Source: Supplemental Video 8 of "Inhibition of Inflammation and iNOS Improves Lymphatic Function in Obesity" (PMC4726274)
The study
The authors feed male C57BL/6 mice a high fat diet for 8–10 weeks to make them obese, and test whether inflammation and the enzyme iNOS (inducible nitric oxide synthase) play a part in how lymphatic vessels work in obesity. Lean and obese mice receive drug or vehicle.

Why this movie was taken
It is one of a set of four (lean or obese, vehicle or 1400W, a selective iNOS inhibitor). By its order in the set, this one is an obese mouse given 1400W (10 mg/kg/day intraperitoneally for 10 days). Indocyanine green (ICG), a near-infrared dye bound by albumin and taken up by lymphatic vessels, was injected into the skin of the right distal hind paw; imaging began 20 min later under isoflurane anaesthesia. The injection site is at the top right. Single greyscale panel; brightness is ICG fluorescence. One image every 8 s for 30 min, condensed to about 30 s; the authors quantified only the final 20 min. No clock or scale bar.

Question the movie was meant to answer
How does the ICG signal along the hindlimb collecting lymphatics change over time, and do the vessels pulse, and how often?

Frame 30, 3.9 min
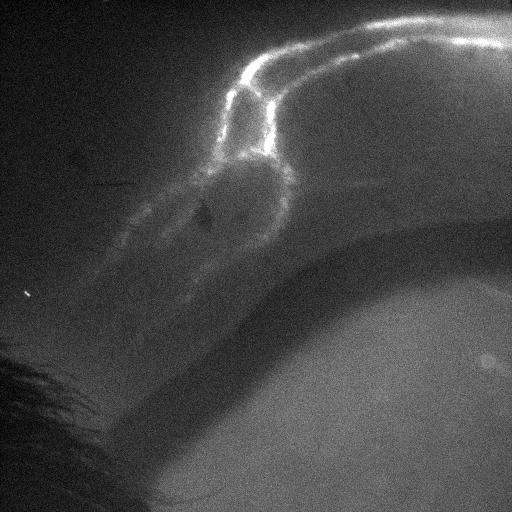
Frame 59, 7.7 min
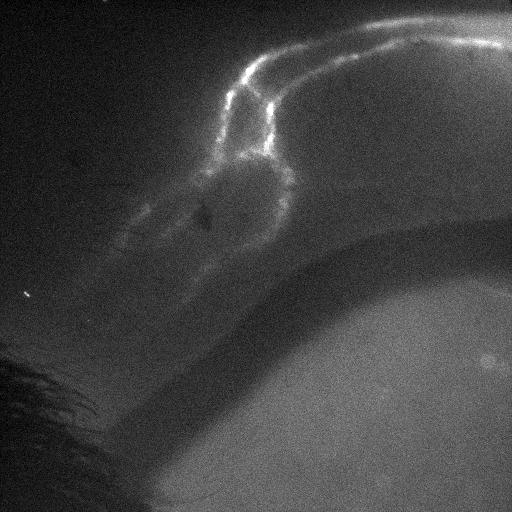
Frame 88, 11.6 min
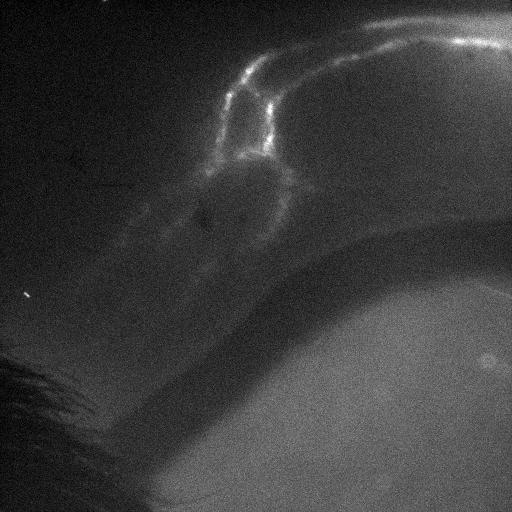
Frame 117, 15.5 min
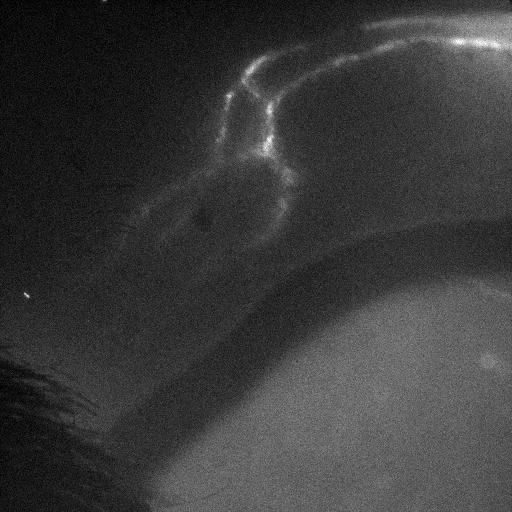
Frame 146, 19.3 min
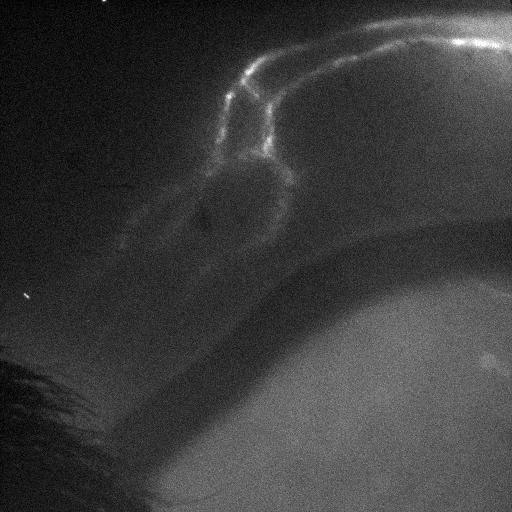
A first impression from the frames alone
Outer and inner routes change dye load in opposite phase at each beat. Frames: when the outer ankle segment and crown lose dye within one image, the cross-branch and near inner limb usually brighten, and at some beats (24.8, 25.7 min) the inner limb's continuation into the leg shows more clearly while the outer leg branch fades. Opposite signs in one image exclude lighting or focus. Inference: the contracted outer route acts as a shut gate that diverts or backs up lymph through the loop, so the network behaves as a coupled two-path circuit. Some of the apparent ejection of the outer route may therefore go sideways instead of up the leg.

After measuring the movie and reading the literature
Emptying lymph vessel, neighbours briefly brighten
In one mouse ankle, when an outer lymph vessel empties, a cross-link (52 of 53 beats) and a neighbouring loop (51 of 53) brighten in the same image and largely return by the next, but whether lymph is truly diverted was not tested.

What cannot be settled comes first. Deciding whether lymph is diverted needs the cross-branch blocked and images several times per second. Neither is available, so cause and flow direction are untested.

Collecting lymphatics are chains of small pumps. Here two run side by side across a mouse ankle, joined by a cross-branch and a loop. I defined beats only by sharp dips in the crown of the loop and measured the other segments at those 53 images. The outer ankle dimmed in 47 and the far outer leg in 52. In the same images the cross-branch brightened in 52 (+20%), the near loop in 51 (+17%) and the inner limb in 42 (+3%). The elbow upstream also brightened. Correlations with the crown of -0.82 (cross) and -0.74 (loop) far exceed time-shifted controls. The event map without background subtraction shows the same pattern, and lighting steps, a 0.14-pixel shift or glare cannot produce opposite signs.

The "shut gate, two-path circuit" reading is only partly supported. For it: gains lie next to the emptying unit, follow irregular beats, and loop gain grows with crown loss. Against it: cross and limb gains do not clearly grow with outer loss, and limb gain runs the wrong way against ankle loss. At frame 70, after a very large ankle loss, the loop nearly doubled while cross-branch and limb dimmed. The inner limb's feeder vessel does not back up, the proximal outer leg brightens rather than empties, and the inner leg does not gain on average (up 53%), although it did at the reader's frames 187 and 194. Extra dye in the cross-branch is gone 8 s later. The data favour brief displacement from the crown into the loop, with damming upstream, over rerouting up the leg. Shared timing of separate contractions remains possible.

Neighbouring-branch gains also appear in 2 of 5 other movies, both lean, with hand-picked seeds. A third is ambiguous, one negative and one unreadable. I make no claim about obesity or the drug.

The paper counts peaks from single regions and, in what I read, does not discuss coupling. A peak in the cross-branch here marks another vessel's emptying, though differences in peak counts between segments partly reflect noise.

The nearest paper opened is a network model balancing pressure at junctions. Collateral and retrograde flow is known after node removal. What is left as new is a beat-by-beat example in one unoperated limb.

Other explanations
1) Shared timing: the neighbours are in their own filling phase when the outer route contracts. Cannot be excluded at 8 s; about 15%. 
2) Independent inner contraction creating the contrast: 42 inner-leg dips coincide with outer beats in 19% against 23% by chance, and in the 30 beats with no inner-leg dip one frame either side the cross is still up 30/30 and loop 97%. But 38% of inner-leg dips are one frame before an outer beat, above the 23% mean and at the edge of the same-frame shift range (10-38%), so some timing relation remains possible. About 10%. 
3) Lighting, motion, focus, scaling or glare: opposite signs, 0.14 px shift and the un-subtracted map argue against; loss of outer glare would darken neighbours. Under 3%. 
4) Retrograde ejection against dammed inflow: both inside the best explanation, not separable.

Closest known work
Nearest: PMC4742072 (opened), a network model whose junctions balance pressure and flow, in which a delay at junctions beats synchronous pumping and valves allow a little backflow. Same principle; it is simulation of converging trees. What is left as new is a beat-by-beat in vivo example at natural cross-links. 
PMC3744037 (opened): two parallel rat-tail collectors compared by packet frequency and speed; no beat-by-beat phase in passages read. 
PMC4149501 (opened): mouse hindlimb ICG with collateral and retrograde flow after node removal; here no obstruction. 
PMC4785392 (opened): valve opening and closing through a contraction, single vessel. 
PMC12148206 (opened): unbranched rat vessels; notes converging branches may complicate in vivo conduction data. 
PMC5935665 (opened): mouse hindlimb drainage routes; no beat dynamics in passages read. 
PMC6650476, PMC10692214: listing only.

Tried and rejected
Lighting, motion, saturation and glare as causes. Lag analysis: strongest at zero lag, order not resolvable at 8 s. Dye continuing up the inner leg: apparent gain disappears against quiet frames. Reverse coupling, inner-leg dips loading the outer ankle: +3.3 +/- 0.8, up 82% of 34, but only 12 dips lie clear of outer beats, so suggestive only. Dose relation: holds for loop, fails for cross and limb. Obesity or drug specificity: the pattern is also in lean Videos 5 and 6, but one movie per group cannot compare groups.

